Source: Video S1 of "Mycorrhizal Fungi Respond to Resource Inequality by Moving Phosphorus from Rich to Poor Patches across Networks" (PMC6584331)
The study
The authors grow the fungus Rhizophagus irregularis (strain A5) with transformed carrot (Daucus carota) roots in divided Petri dishes, give parts of the fungal network different amounts of quantum-dot-tagged phosphorus, and ask how the fungus stores, moves and trades it.

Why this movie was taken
It comes from a separate experiment on the contents of living hyphae under control conditions, with no quantum dot-apatite added. Hyphae that had crossed into a root-free compartment were imaged on an inverted microscope with a 40x objective. The caption calls it brightfield. The colours are a look-up table applied to greyscale for contrast: there is no fluorescent marker, and colour only reports image intensity. Traceable contents are described as, for example, organelles. Single panel; the printed clock runs from 0.3 s to 12.2 s in the usable frames (80 frames, about 0.15 s apart). Scale bar 25 µm. The direction of the host root is not marked in the frames.

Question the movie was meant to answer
Do the cellular contents move inside the hyphae, and if so, how, in which directions, and does this change over time?

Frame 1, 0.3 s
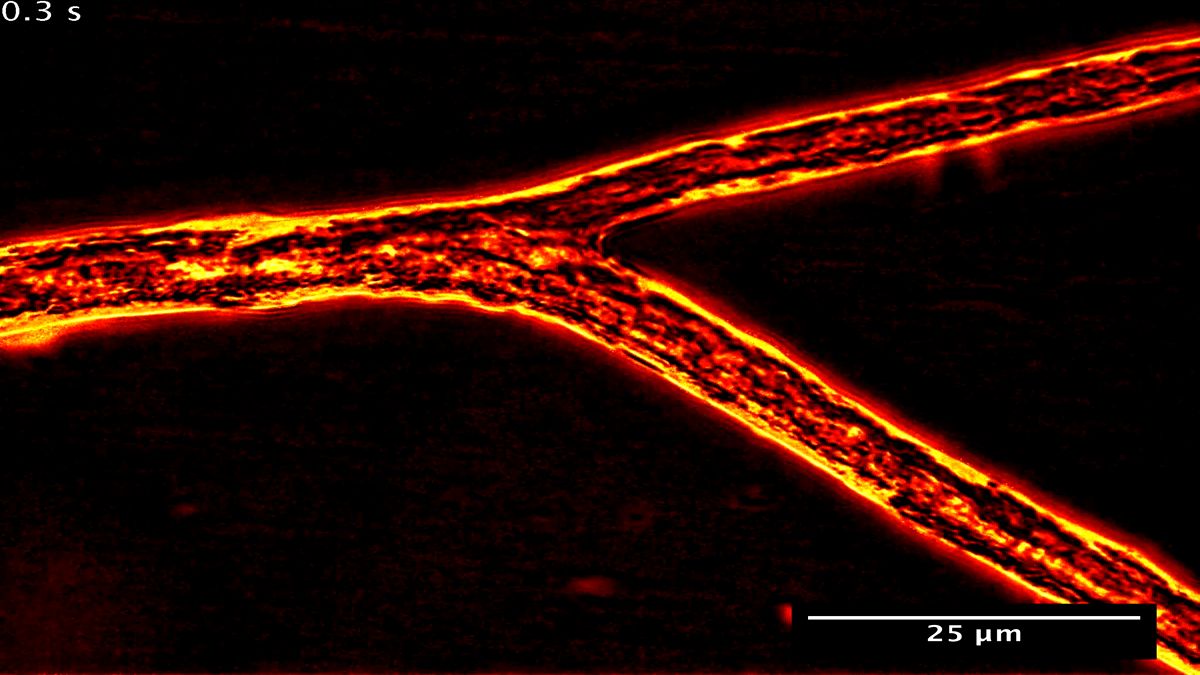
A living hypha of *Rhizophagus irregularis* forks here, outside the root, in the fungal network that gathers phosphorus and trades it for the host's sugars and lipids. Hyphae of this group are known to be largely coenocytic: few cross-walls divide them, so many nuclei share one cytoplasm with mitochondria, lipid droplets and vacuoles that can hold polyphosphate. From other work, phosphorus moves rootward and carbon outward through these tubes, carried by cytoplasmic streaming and probably by both cytoskeletal motors and pressure-driven flow. The movie asks whether contents move, which way, and whether that changes within seconds; a fork also tests how traffic is shared between branches.

The fungus looks intact and full of cytoplasm. A trunk about 6 µm wide opens into a similarly broad branch and a thinner one of about 4 µm, with no septum visible at the junction, so the lumen appears continuous. Densely packed granules and short strands, many aligned lengthwise, fill all three arms between the bright margins of wall and peripheral cytoplasm. Contrast here is optical, so individual granules cannot be identified as particular organelles. Lengthwise alignment would suit streaming or cytoskeletal tracks, but one frame cannot show motion, and the rootward direction is unknown.

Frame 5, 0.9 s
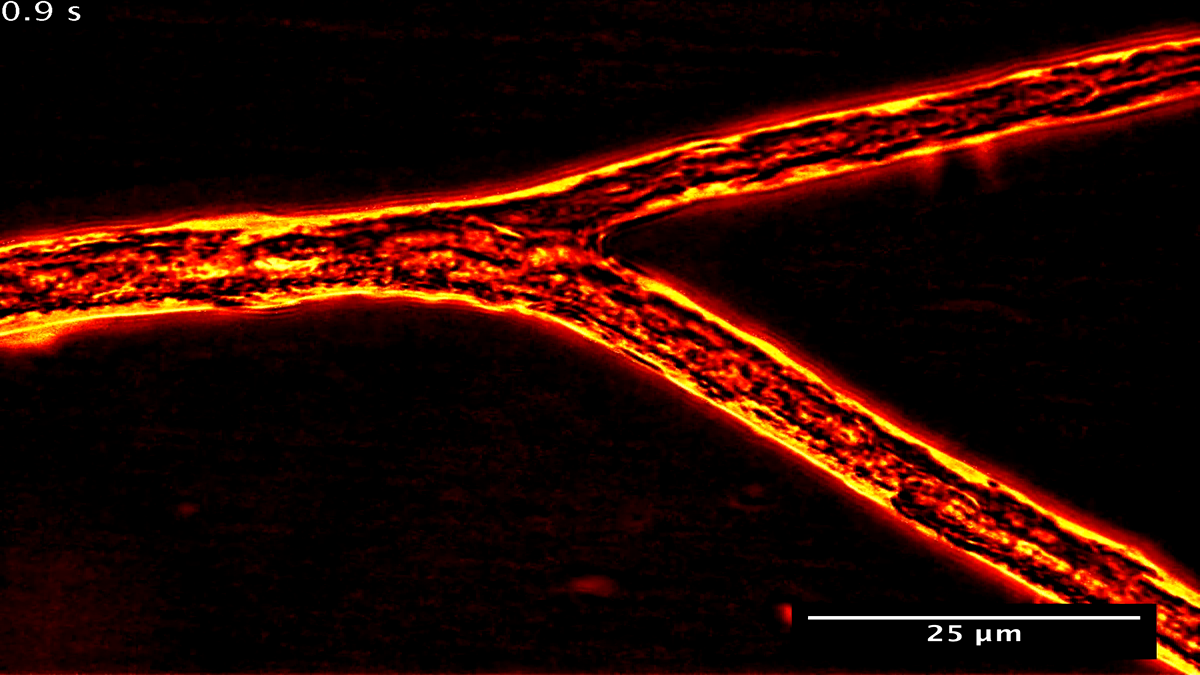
The fungus is already running traffic in opposite directions at this fork. Within 0.6 s granules in the thinner branch move toward the fork, gathering pace from about 4 to 8 µm/s, while granules across most of the broader branch move away from it at about 6 µm/s. The trunk divides the same way: the half continuous with the broader branch carries granules toward the fork at about 6 µm/s, and the half leading from the thinner branch creeps away from the fork at 1 to 1.5 µm/s. The walls stay put, so the hypha as a whole has not shifted.

Opposite streams side by side in one undivided lumen are hard to explain by a single pressure difference along the tube. Motors on cytoskeletal tracks could drive at least one of them, with pressure or return flow moving the other.

Not everything is carried along. A dense patch in the trunk and another just inside the fork's crotch hold their positions, so some contents are probably anchored, or lie in slower cytoplasm near the wall. Which direction is rootward remains unknown.

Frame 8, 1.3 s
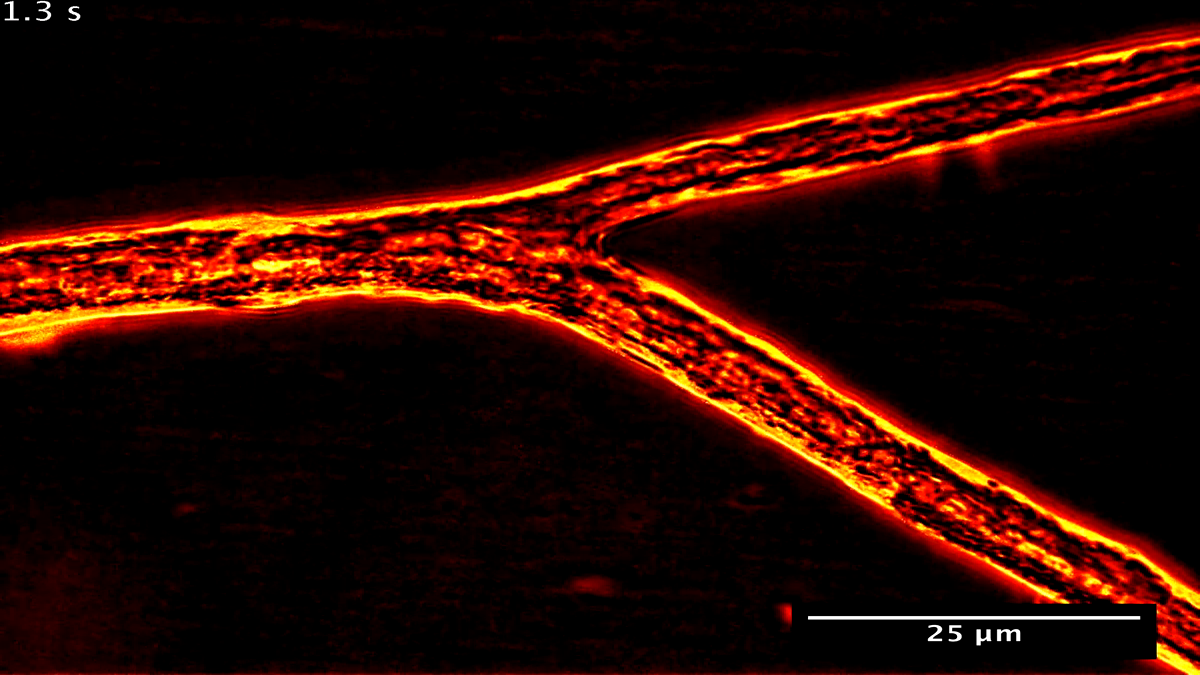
The fungus keeps its two-way traffic running without a pause. Contents of the thinner branch now approach the fork at 8 to 9 µm/s, faster than before, while those in the core and outer part of the broader branch leave it at a steady 6 to 7 µm/s, fed by the outer half of the trunk at the same speed. The trunk's other half drifts away from the fork at only about 2 µm/s. One stream is therefore speeding up while its neighbour holds its pace, which suggests that they are driven, or at least controlled, separately.

The periphery behaves differently. A curved outline beneath the outer wall of the thinner branch, just past the fork, and fine lengthwise streaks along the outer side of the broader branch stay in place while the neighbouring core travels. The trunk's dense patch also persists. Near the fork, the crotch-side margin of the broader branch is likewise almost still. This strengthens the case for mobile lanes beside slower or anchored cytoplasm, and the steady walls make focus drift a weak explanation.

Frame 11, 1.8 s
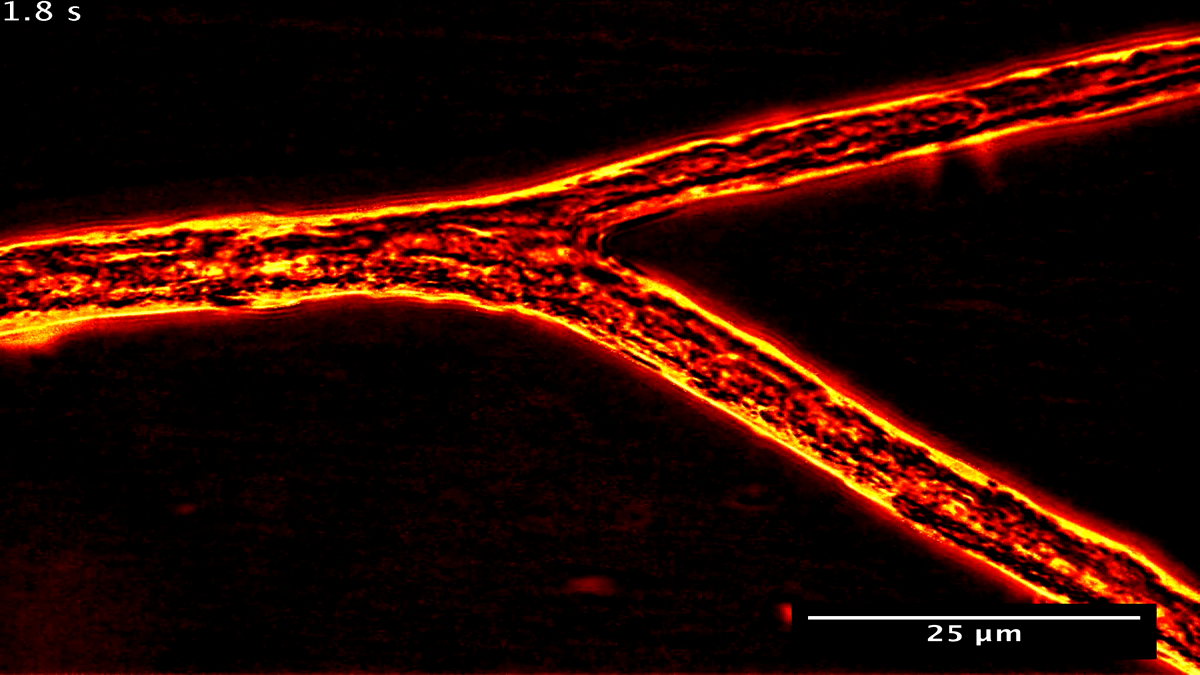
The fungus is carrying a large compartment along its thinner branch toward the fork, within the stream already heading that way. A rounded end with a thin, continuous outline, spanning much of the lumen, becomes distinct by 1.6 s and lies about 1.5 µm nearer the fork at 1.8 s; a fainter edge at 1.5 s fits the same path. That is roughly 10 µm/s, the same speed as the granules around it. The body trailing toward the fork is elongated, so it may be a tubular vacuole, which in other work on these fungi can hold polyphosphate, but its contents are not identified here.

Traffic elsewhere does not follow this direction. The core and outer part of the broader branch still stream away from the fork at about 6 µm/s, while the broader branch's crotch-side lane is losing speed. In the trunk, the half facing the thinner branch moves away from the fork at 3 to 4 µm/s as the other half still comes toward it. The outline near the thinner branch's outer wall and the patch at the crotch remain in place.

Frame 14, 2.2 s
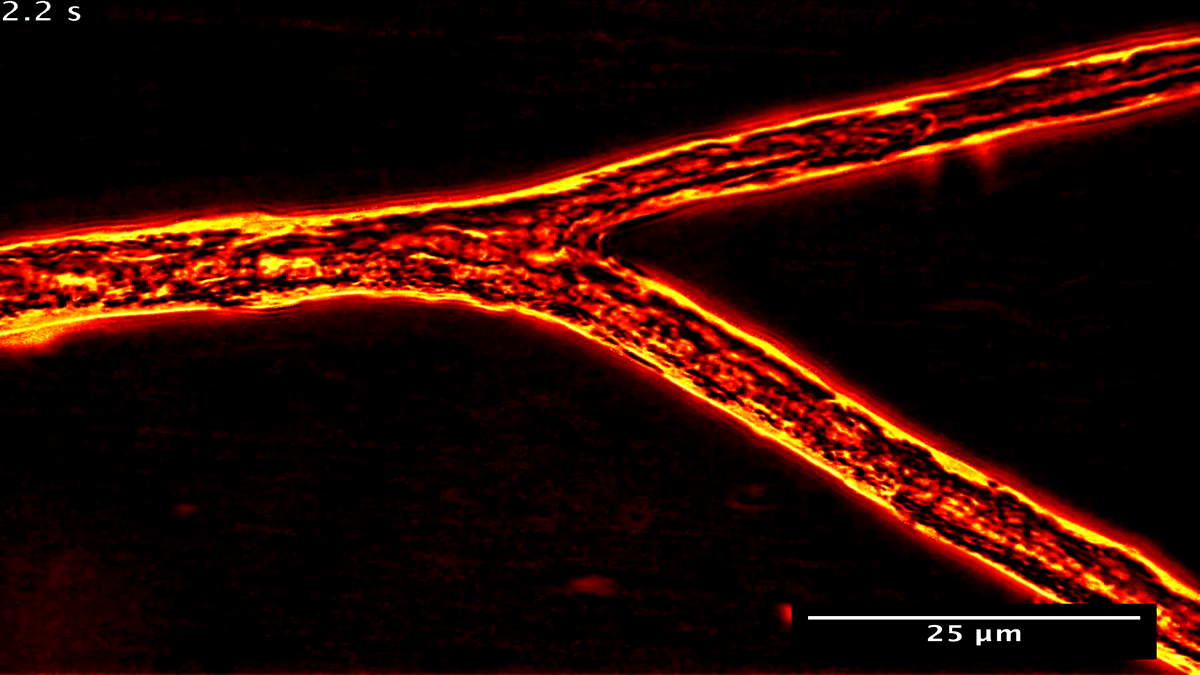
The fungus keeps carrying the rounded compartment along its thinner branch toward the fork at about 10 µm/s. The cap advances about 4 µm in this interval with no pause or reversal, and such steadiness beside still walls argues against jostling or focus drift.

The cap keeps its curved outline as it travels, as a membrane-bound body would, and the lumen behind it looks more streaked than granular. This fits the trailing end of a long vacuole or of a dense plug of cytoplasm, though its contents remain unidentified. Bulk flow could push it along, or motors could pull it; the speed alone does not decide.

Opposite traffic runs alongside. The broader branch still exports granules at about 6 µm/s through its core and outer part, supplied by the trunk's outer half. Farther down the trunk, a narrow strand along the wall on the thinner branch's side also comes toward the fork at about 4 µm/s, although the contents next to the junction on that side are leaving. The crotch-side lane of the broader branch has slowed to 1 or 2 µm/s, and the patches in the crotch and trunk stay put.

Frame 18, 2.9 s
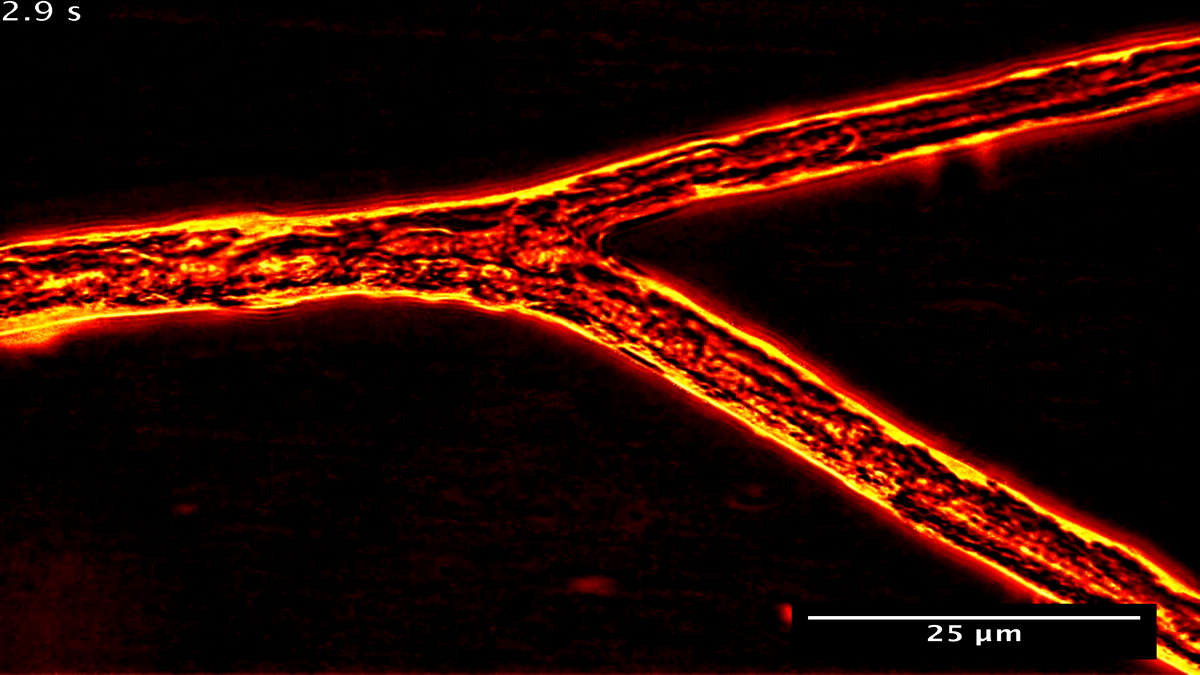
The fungus keeps drawing the long compartment in its thinner branch toward the fork, a little faster than before. Its rounded trailing end advances nearly 6 µm in this interval, about 11 µm/s. The last step is shorter for every moving lane at once, which means that the final two views are closer in time, not that traffic slowed. The cap stays curved and the lumen it vacates stays streaked, so the granular-to-streaked boundary travels with it. A long vacuole or a dense column of cytoplasm would both look like this, moved by flow, motors or both.

The curved outline near that branch's outer wall stays within about a micrometre of its place as the body slides beneath it, which supports slower or tethered material at the periphery.

At the fork, the crotch patch becomes rounder and broader, and the trunk's dense patch is less compact. My earlier reading of both as fixed may therefore be too strong: they may be slow, deformable contents. The broader branch still sends granules away from the fork at about 6 µm/s, although its crotch-side lane near the junction has almost stopped.

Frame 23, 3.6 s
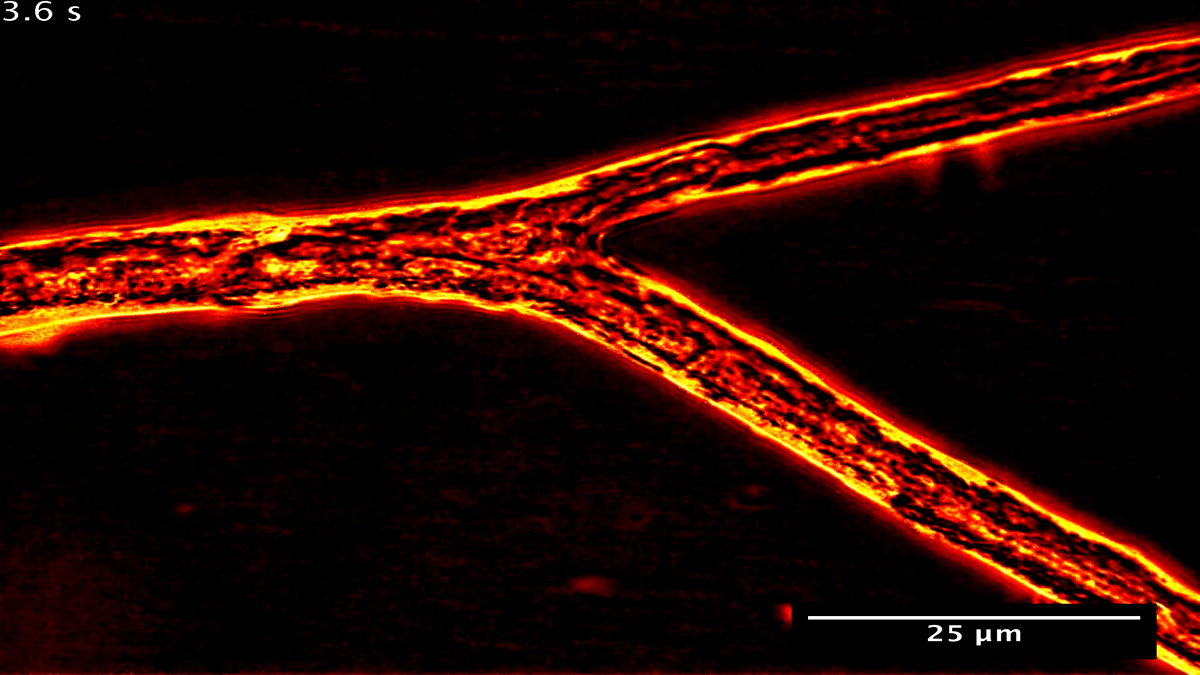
The fungus is now moving material both ways inside its thinner branch. The long compartment heads for the fork faster than before: its rounded trailing end covers about 9 to 10 µm, mostly in steps of 1.7 to 2.3 µm, giving roughly 13 µm/s. Behind it, about 20 µm from the fork, a mottled patch in the mid-lumen travels the other way at about 5 to 6 µm/s. The branch therefore exports cargo at the same speed as the broader branch while importing it more than twice as fast. A rise in pressure alone should speed everything in one direction, so motors or separate flow lanes probably contribute.

Past the junction, a rounded outline at the trunk's mouth moves at least 3 µm into the trunk, and contents on that side leave the fork at 6 to 8 µm/s. Material from the thinner branch thus feeds the trunk. The crotch patch keeps its place although its outline blurs.

A lengthwise boundary from trunk to broader branch separates these leaving contents from granules that come up the trunk's outer half and continue into the broader branch. The two lanes it divides run in opposite directions.

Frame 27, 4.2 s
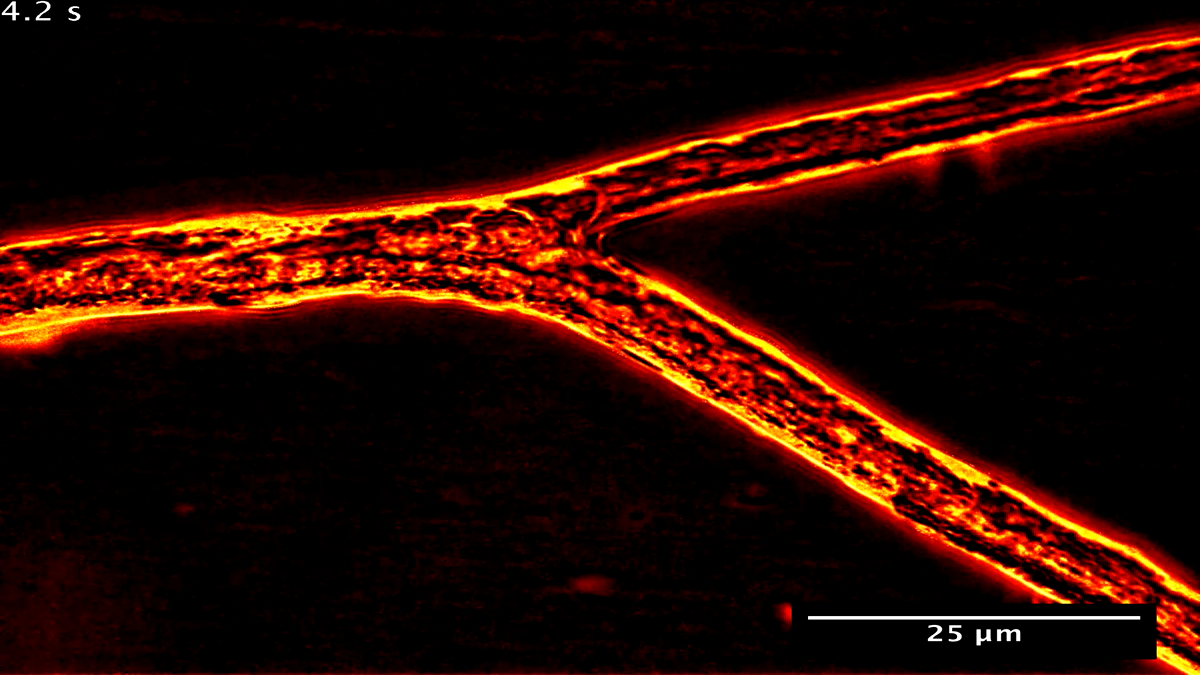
The fungus is delivering the long compartment from its thinner branch into the trunk. The trailing cap travels almost 10 µm and reaches the junction by 4.2 s, averaging about 18 µm/s, with middle steps near 3 µm and a last step near 2 µm. Traffic has therefore sped up again, with some slowing as the cap reaches the widening mouth. Well behind it, the mottled patch keeps moving out along the same branch at about 6 µm/s, so the faster import does not stop the export.

Ahead of the cap, a granule-rich body with its own curved rear edge becomes clear at the trunk's mouth by 3.9 s and moves roughly 3 µm into the trunk, with a smoother pocket opening behind it. Separate compartments thus seem to pass in sequence, deforming as the lumen widens, which fits flexible vacuoles or cytoplasmic plugs.

The crotch patch remains close to its place between the two arms. It may be tethered, or caught in slow flow where streams meet. The broader branch's outer part still exports granules at about 6 µm/s, while parts of its crotch-side lane, nearly stationary until now, begin to creep back toward the fork.

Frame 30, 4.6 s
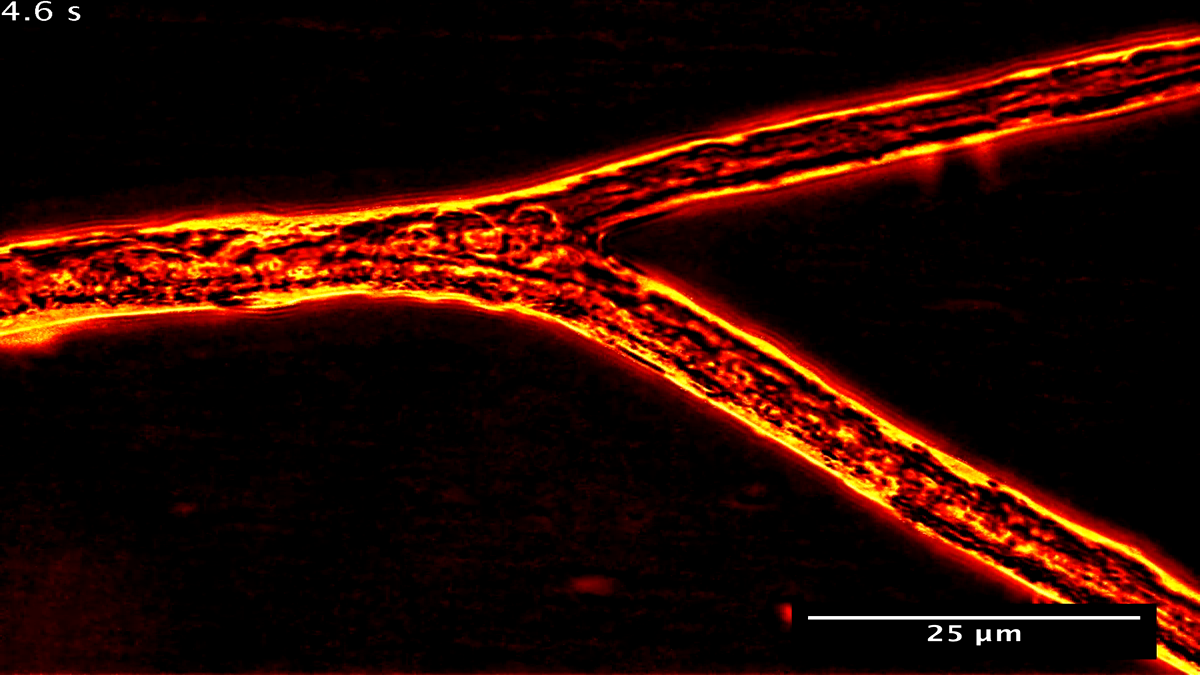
The fungus has now brought the long compartment's trailing end into the trunk, and that end has slowed. The cap moves about 3 µm in this interval, near 8 µm/s instead of 18; the middle step looks short only because those two views are closer in time. Conduit geometry is the better explanation, since farther out along the thinner branch streaks still rush toward the fork at about 16 µm/s. Contents driven through a 4 µm tube should slow by about half on entering a 6 µm one, and there is no sign that the drive has dropped.

The cap changes from a shallow arc across the branch to a tight dome, as a flexible membrane-bound body would when released from a narrow tube. The granule-rich body ahead advances at a similar pace, keeping a gap of about 4 µm, so both probably ride the same stream.

Both stay on the thinner branch's side of the trunk. Beside them, granules bound for the broader branch travel the opposite way at about 5 to 6 µm/s, so the trunk holds two opposed lanes with little visible mixing. The crotch patch barely moves as the cap passes, supporting tethering or very slow flow there.

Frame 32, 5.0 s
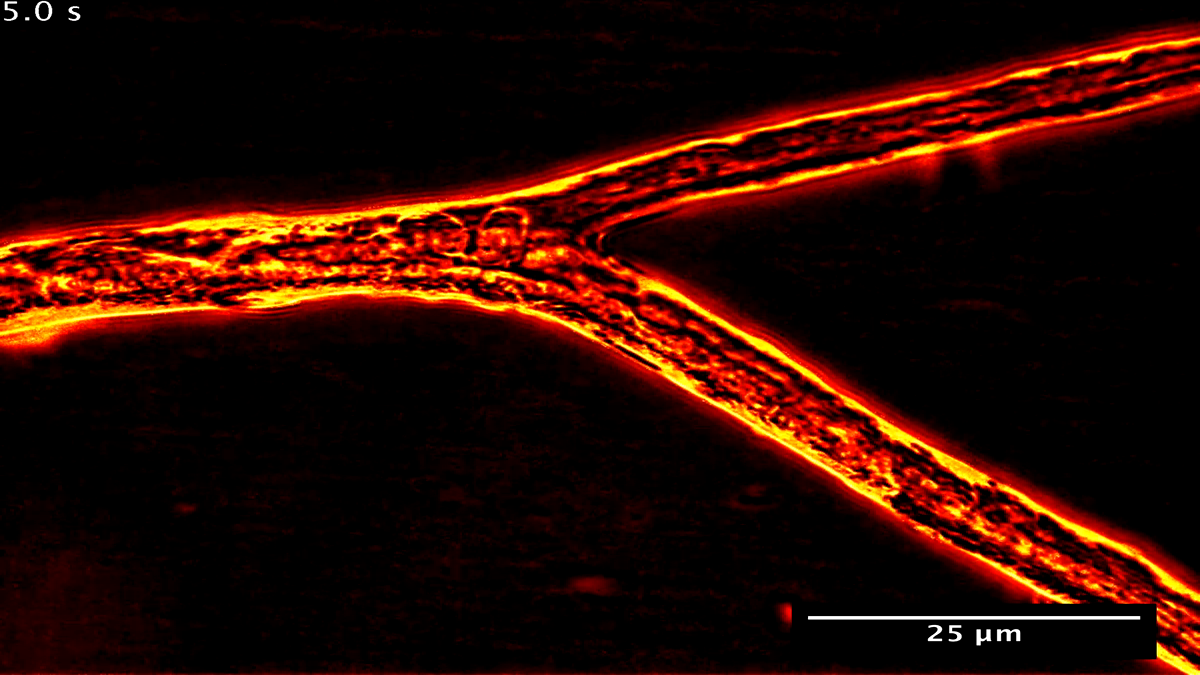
The fungus keeps carrying both rounded bodies deeper into the trunk at a steady pace. The trailing cap moves about 2.5 µm in two nearly equal steps, roughly 8 µm/s, while the rear edge of the granule-rich body ahead moves as far and the spacing between them holds. The thinner branch still delivers streaked cytoplasm behind them at 15 to 18 µm/s in its farther part, so the bodies are slower because the same stream has entered a wider tube. Matched speeds favour a shared stream, although motors could also move neighbours together.

The cap now looks like the rear of a rounded body about 3.5 µm across, with a front edge close behind its neighbour and granular material in its inner half. My "long compartment" may therefore have been a train of separate vacuole-like bodies, or one that rounded up in the trunk.

The crotch patch stays beside this traffic, stretching slightly trunkward at most, so slow flow or tethering there still fits. The broader branch goes on exporting granules at about 6 µm/s, and its crotch-side lane drifts toward the fork at 1 µm/s or less.

